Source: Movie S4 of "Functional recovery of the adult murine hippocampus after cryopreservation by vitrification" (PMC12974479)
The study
The authors load adult mouse brain slices, and whole brains in situ, with a cryoprotectant mixture called V3 (dimethyl sulfoxide, ethylene glycol, formamide and polyvinylpyrrolidone), cool them to cryogenic temperature, rewarm them, and test structure, metabolism and electrophysiology.

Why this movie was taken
It belongs to a series in which slices loaded with different final V3 concentrations are watched during rewarming. Here the final concentration is 54% w/v and rewarming is slow. The slice (horizontal, nominally 350 µm thick) lies on a polyester mesh (mesh size 74 µm) and is covered with isopentane at about -160 °C. Stereomicroscopy, lit from behind, single view, with no stain or fluorescent marker. Transmitted light is the readout: in this study glassy tissue looks transparent, whereas ice makes it dull and opaque. No clock, temperature readout or scale bar is visible in the two frames supplied; the frame interval is not stated.

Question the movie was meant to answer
At this V3 concentration, is there visible ice in the slice after cooling, and does its appearance change during slow rewarming?

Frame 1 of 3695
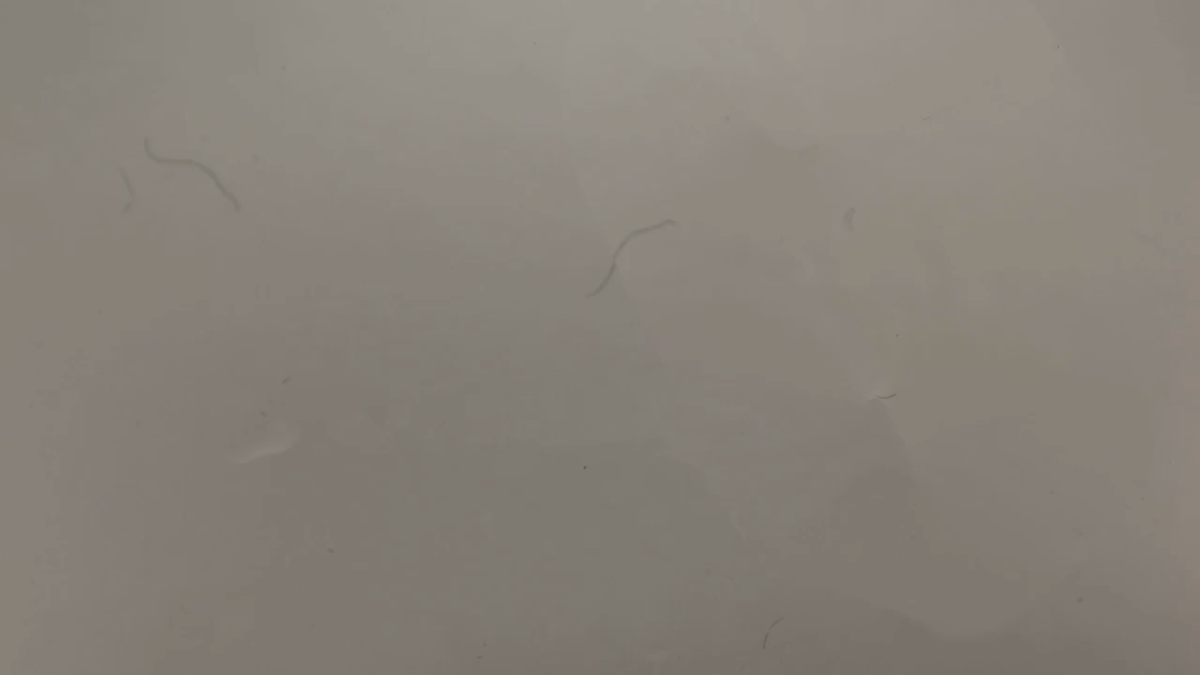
The system is an adult mouse brain slice: neurons, glia and vessels packed around a narrow extracellular space, with myelinated tracts that scatter light even without ice. Its water normally lets ions and metabolites move. On freezing, ice usually starts outside cells, concentrates the remaining solutes and draws water out through the membranes, deforming neurites and synapses; ice inside cells can disrupt membranes directly. V3 counters this: dimethyl sulfoxide, ethylene glycol and formamide enter cells and hinder water from ordering into crystals, while polyvinylpyrrolidone, a large polymer, probably stays mostly extracellular. With enough V3, cooling can arrest tissue water as a glass, halting diffusion and metabolism.

Slow rewarming is the demanding test. Above the glass transition, molecules regain mobility, and nuclei too small to see after cooling have time to grow before the melting point is reached. The experiment asks whether 54% V3 prevents both ice on cooling and this devitrification, either of which should make the tissue opaque.

No tissue can be read here. The hazy field shows no slice edge, tract or mesh, only stray fibres and specks. The study's 53% movie opens on the same fibres, so this is most likely the bare surface under the microscope before the sample is in view. The absence of a dark, opaque area is therefore not evidence of vitrification.

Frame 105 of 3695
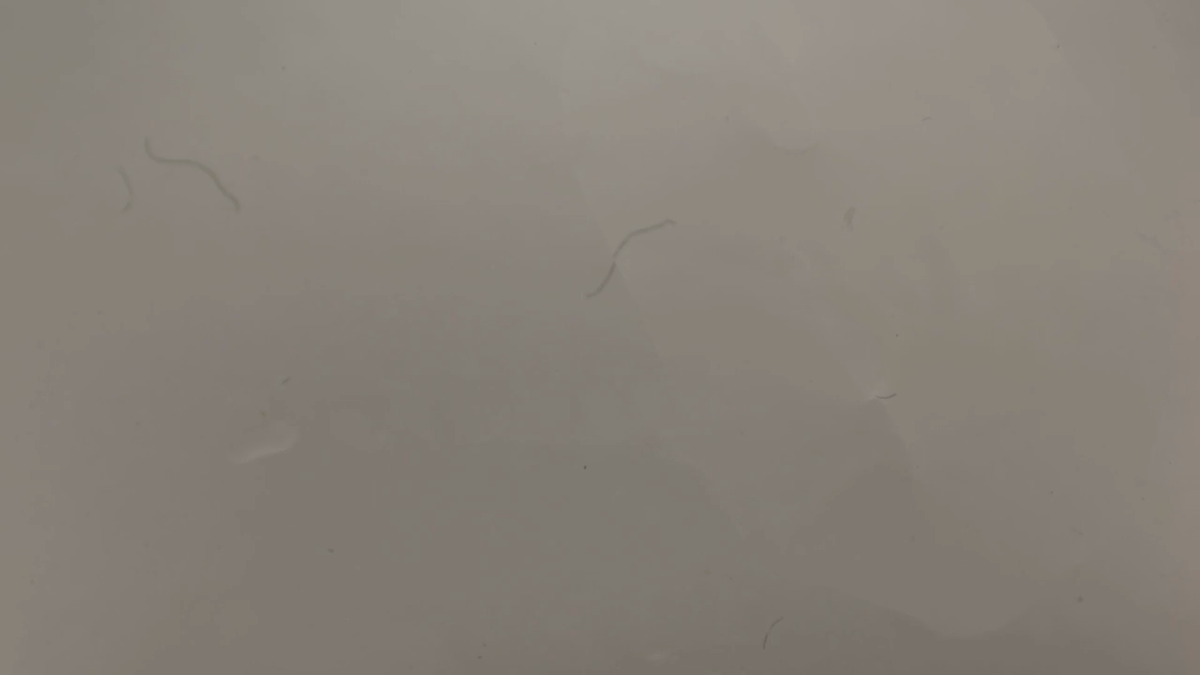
No brain slice is in view yet, so nothing can be said about its physical state: no slice edge, myelinated tract or mesh has appeared. The same fibres and specks stay in place, and the tone holds steady to within about 0.1%. Because the same fibres also open another slice's movie, they belong to the bare surface under the microscope, not to this sample.

This steadiness is therefore not the steadiness of a glass, in which water and V3 molecules would be too immobile for crystals to grow, and it is not that of frozen tissue either. These frames neither support nor weaken the idea that 54% V3 prevents ice. A recognisable slice is needed first, as a baseline for any later loss of transparency.

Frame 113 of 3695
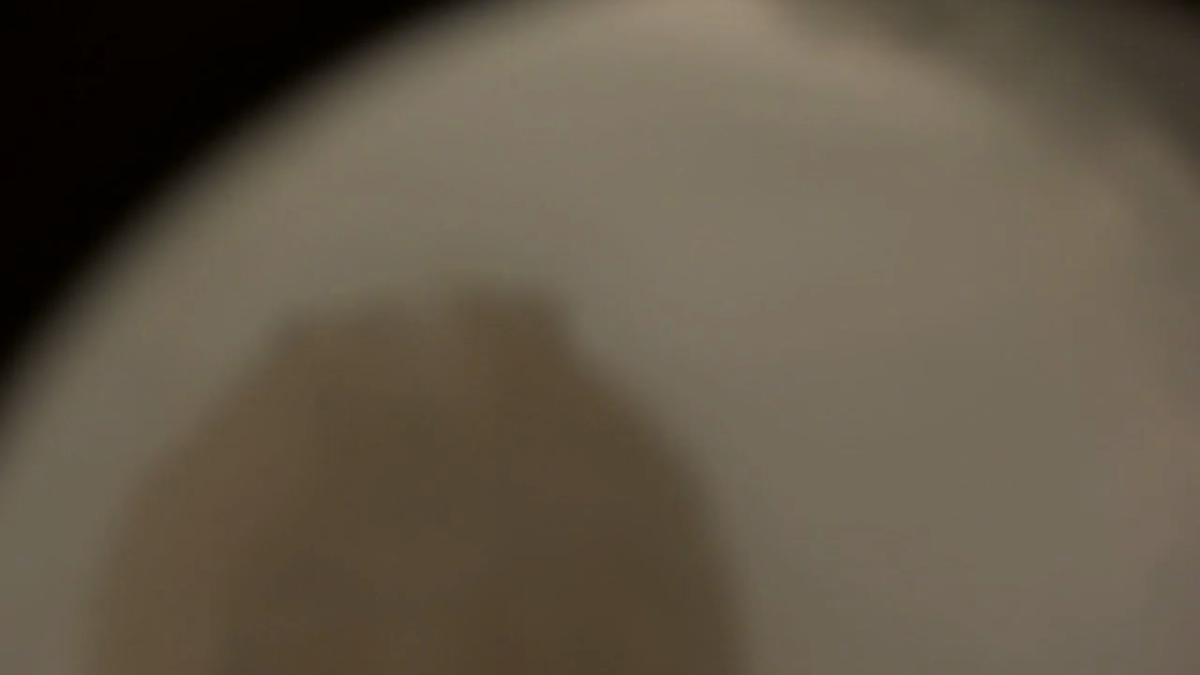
The brain slice has now probably come into view, and its abrupt appearance within a few frames reflects a change of view or placement of the sample, not ice spreading through tissue. A broad, tapering outline with a blunt, notched end suits one end of a horizontal slice, with the notch perhaps marking the midline, although blur prevents naming the region.

The tissue passes less light than its surroundings but is much less dark than the field's outer border. Myelin, membranes and remaining blood pigment could cause this loss by scattering and absorption, without ice; crystals in or between cells could add to it. Because defocus hides tracts, mesh and any grain, this tone cannot separate glassy from frozen tissue, and it is not yet a usable baseline for devitrification.

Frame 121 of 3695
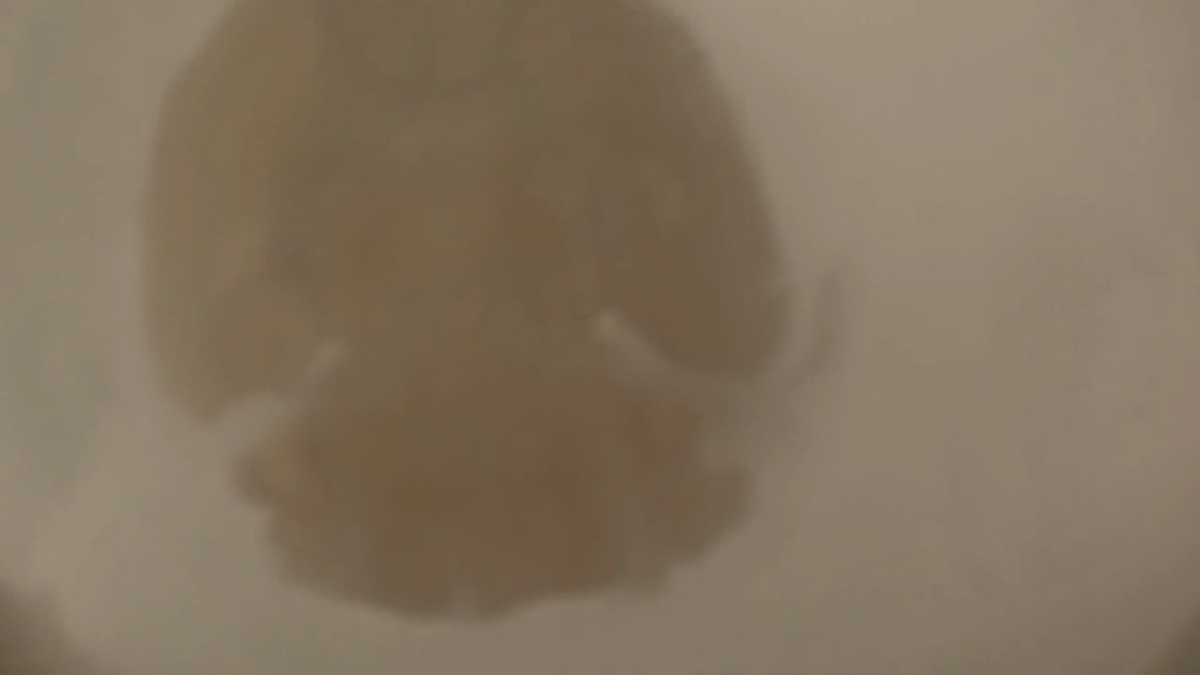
The slice can now be recognised as a horizontal section, and it transmits light across its whole area, with no sharply bounded opaque patch. The two smooth cerebral hemispheres lie rostrally. Behind them, pale clefts separate the caudal cortex, probably with hippocampus beneath, from the midbrain and a scalloped cerebellum whose lobed edge reflects its folia. The blunt, notched end seen earlier was therefore probably the frontal or olfactory pole.

The tissue looks paler than before, but the background brightened with it as the view moved and focus improved, so this is not clearing or melting. The cerebellum and central brainstem region are darker than the lateral cortex on one side, which fits denser myelin, packed granule cells or uneven thickness; ice could add to it.

This translucency is compatible with glass, but blur could hide fine crystals and the temperature is unknown. It gives only a provisional baseline: devitrification should later dull these regions relative to the background.

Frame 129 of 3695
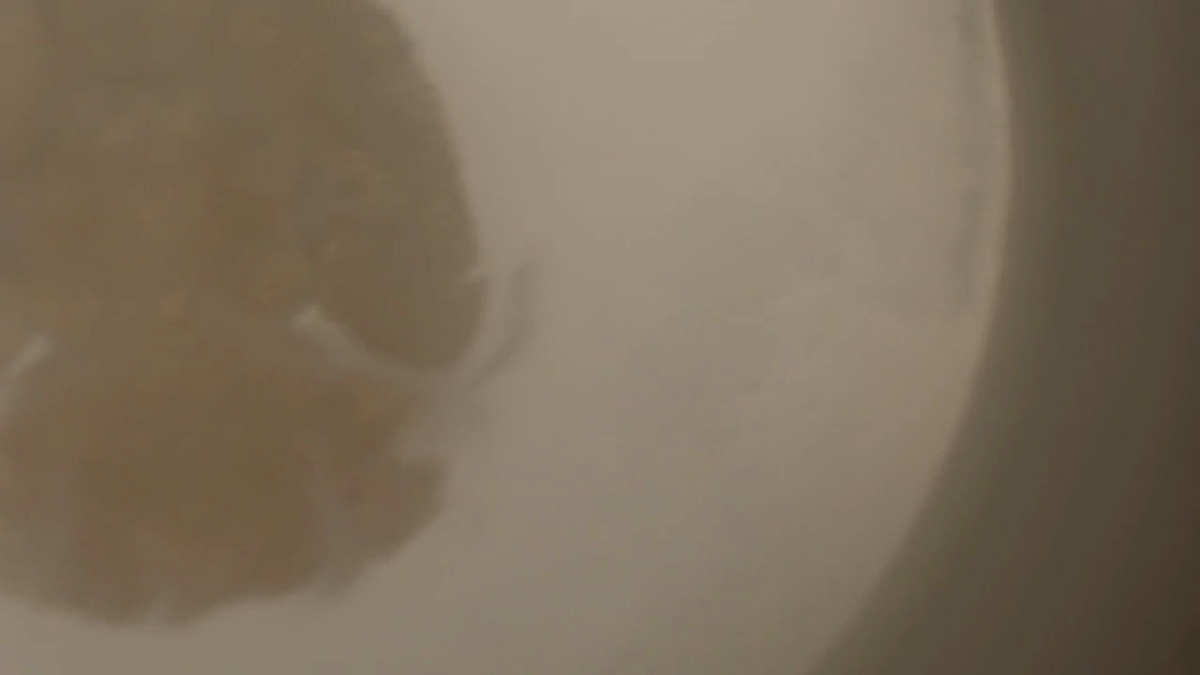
The slice shows no sign of freezing, thawing or swelling over this interval. It is displaced as one piece and then sits still, most likely because the dish or camera was moved. The clefts between caudal cortex and midbrain, and the folia of the cerebellum, keep their shape and spacing. A faint curved strip beside the caudal cortex travels with them, so it lies with the sample; it may be a shred of meninges or a film of residual solution.

Focus is slightly better, so a short pale nick in the lateral cortical edge is now clear. It could be a cutting tear or a small thermal crack, since brittle glass and frozen tissue both fracture, but a faint trace before the move suggests it is not new.

The tissue still transmits light, with soft mottling that fits mixed grey and white matter. No opaque front crosses it, so the provisional baseline stands, though fine ice remains possible.

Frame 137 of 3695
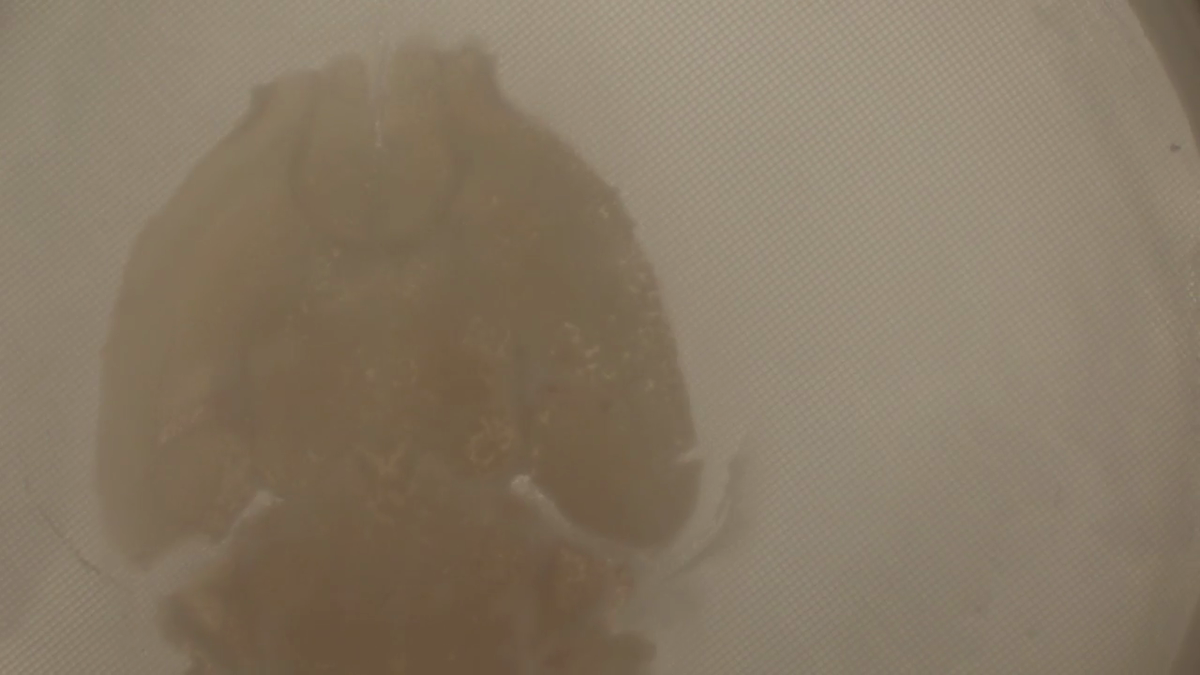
The slice comes into focus already unevenly clear, which suggests that some of its water froze on cooling while other parts became glass. One lateral cortex is smooth and passes light well. The opposite hemisphere and the central brain are duller and carry a net of bright flecks and rings. The study's 53% and 55% movies, which the authors describe as partly crystallized during cooling, show similar granular, flecked tissue, and the 53% slice is likewise dull in one half and clearer in the other; slices at 59% and 65% start without it. The flecks are therefore probably clear gaps left between duller ice domains, although surface frost or residual solution is not excluded.

The section's symmetry confirms the rostral pole, where a midline fissure separates the hemispheres. The darker U opening rostrally, at this level with brainstem, cerebellum and caudal hippocampal region, is probably the anterior commissure and its anterior limbs, where packed myelin scatters light. In the mouse these limbs run from the commissure toward the olfactory bulbs (PMC3555037).

This is the first usable baseline. No opaque front crosses it, and the recentring explains the finer detail. The mesh is sharp beside the slice but hardly visible through it; myelin and membranes could blur it, as could ice.

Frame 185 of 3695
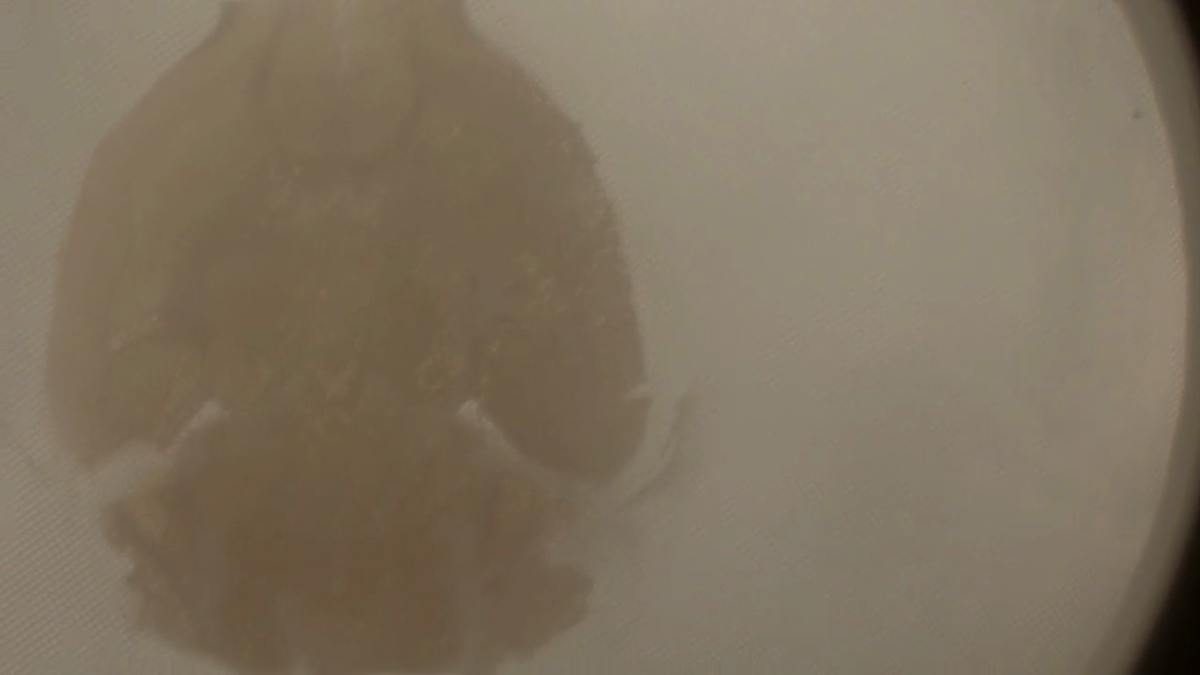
The slice shows no sign of ice growth, melting or cracking here. It shifts as one piece when the view moves, and the clefts, cortical nick and cerebellar folia keep their spacing. Regional contrast also persists: the brainstem and cerebellum stay darker than the lateral cortex, the flecked hemisphere stays duller than the smooth one, and no opaque front appears.

The bright flecks and rings travel with the tissue and keep their pattern without spreading or joining. They therefore belong to the slice or its surface, which makes drifting frost unlikely. Ice formed on cooling, with clear gaps between its domains, would look static like this while the tissue is too cold for crystals to grow.

At the end, the frontal tract outline and flecks soften, but the mesh outside the tissue fades too, so this is lost focus, or possibly haze in the path, rather than devitrification. The baseline of a partly clear slice stands, and whether rewarming has begun is still unknown.

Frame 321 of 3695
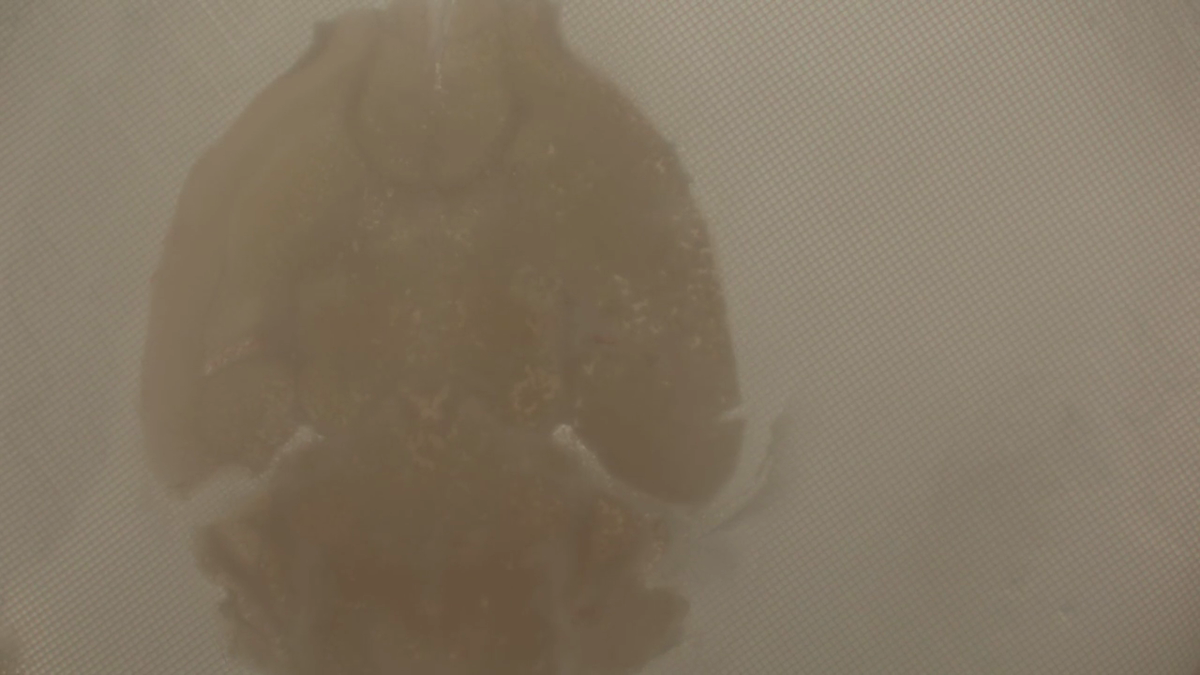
The slice holds its state here, with no sign of devitrification, melting or cracking. Once recentred and refocused early in the interval, it stays still: the clefts, cortical nick and cerebellar folia keep their shape, and tissue brightness drifts by only about 1%. The frontal U-shaped tract and the mesh beside the tissue became crisp together, so the earlier softening was probably lost focus, as devitrification would not reverse this way.

The flecks and rings over one lateral cortex and the central brain neither enlarge, join nor lose contrast. If they are clear gaps between ice domains formed on cooling, the ice around them is not growing visibly, as expected if cold, viscous V3 solution limits water movement. Faint shading that shifts beside the slice lies outside the tissue and is probably haze or uneven isopentane.

The uneven baseline therefore holds, but without a temperature reading this stability does not yet show that the tissue resists ice growth during rewarming.

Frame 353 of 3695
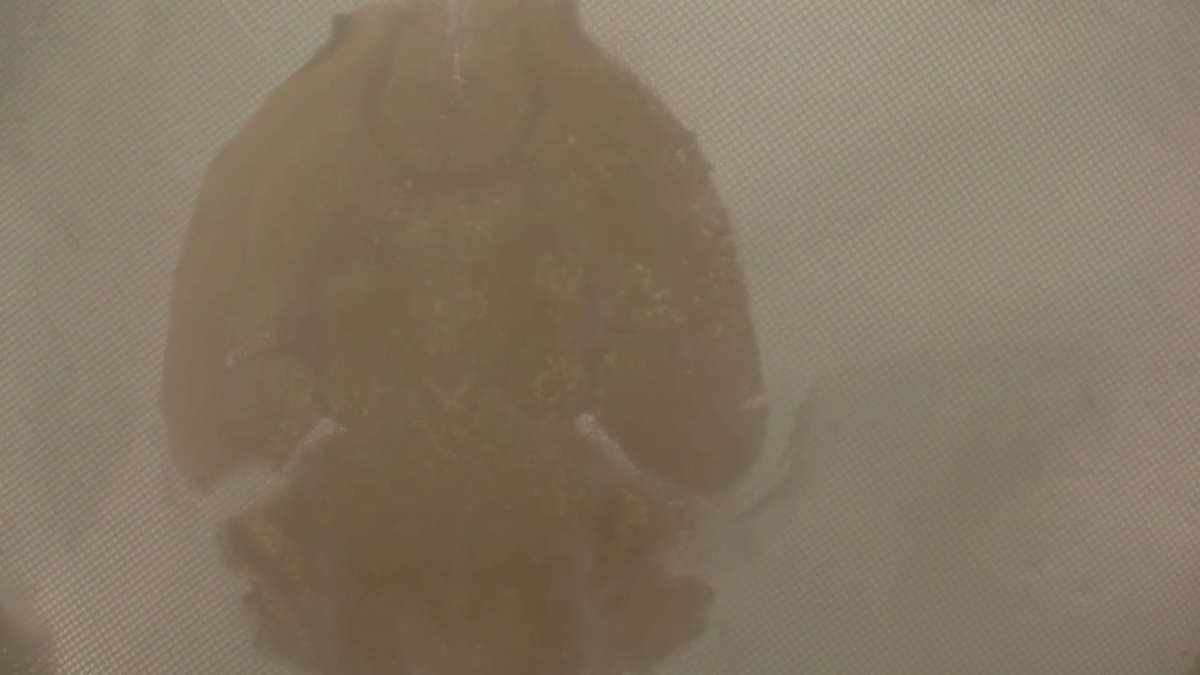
The slice keeps its state through a handling step, with no sign of ice growth, melting or fracture. A blunt instrument sweeps over the frontal cortex, central brain and caudal cortex, then withdraws. It is blurred while the tissue is in focus, so it probably passed above the slice, perhaps to stir the isopentane or clear frost or haze. The sample shifts slightly, but the clefts, cortical nick and cerebellar folia keep their spacing.

The flecks and rings reappear in the same pattern, which further weakens loose, drifting frost and fits features inside the tissue, such as clear gaps between ice domains. Stirring could also bring warmer liquid to the tissue, but no opaque front follows and no region dims.

By the end, the frontal tract outline is slightly softer while the mesh beside the slice stays fairly sharp. Because shading beside the tissue has also shifted, uneven haze is likelier than devitrification, in which tissue dulling should persist or spread. Without a temperature reading, this is not yet evidence of resistance to rewarming.

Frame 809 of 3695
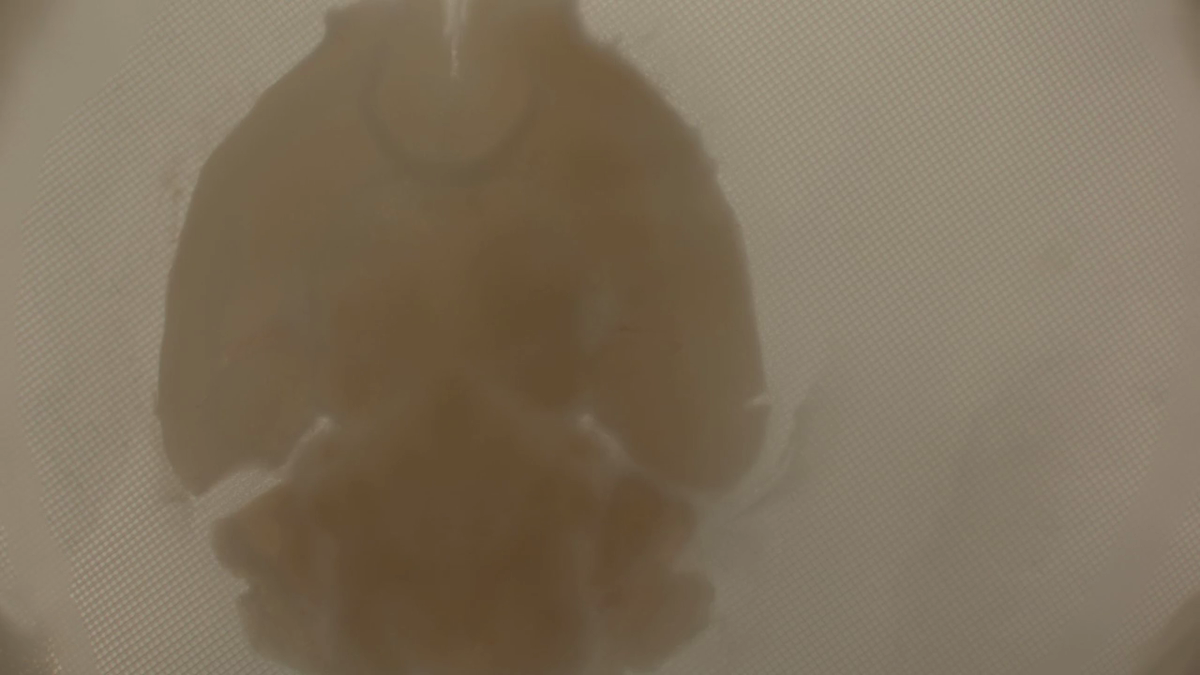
The slice is losing transparency, the first change here that fits ice growing during rewarming. It starts after roughly frame 450, nearly together in the flecked hemisphere, central brain, brainstem and cerebellum, and reaches the smooth lateral cortex about 100 frames later. By the end the central regions have lost about 16% of their light and the two cortices about 10%. The dulling thus spreads as a graded wave across the slice, without a sharp edge. The background does not dim to match, and the clefts and nick persist, so lighting, focus or movement explains this poorly.

Probably the tissue has warmed enough for water to move and for many tiny nuclei to grow. Short wavelengths are lost most, as expected when crystals are small. In warmed dimethyl sulfoxide glasses, many growing crystals likewise darken the whole sample (PMC11008235). The flecked side may lead because ice from cooling already seeds it, or because it warms first.

The flecks and rings fade as their own hemisphere begins to dim. This fits clear gaps closing as ice grows into them; melting surface frost is a weaker alternative. The outline widens by about 1% more than the mesh, which may be ice expanding. The change suggests 54% V3 does not suppress ice during slow rewarming.

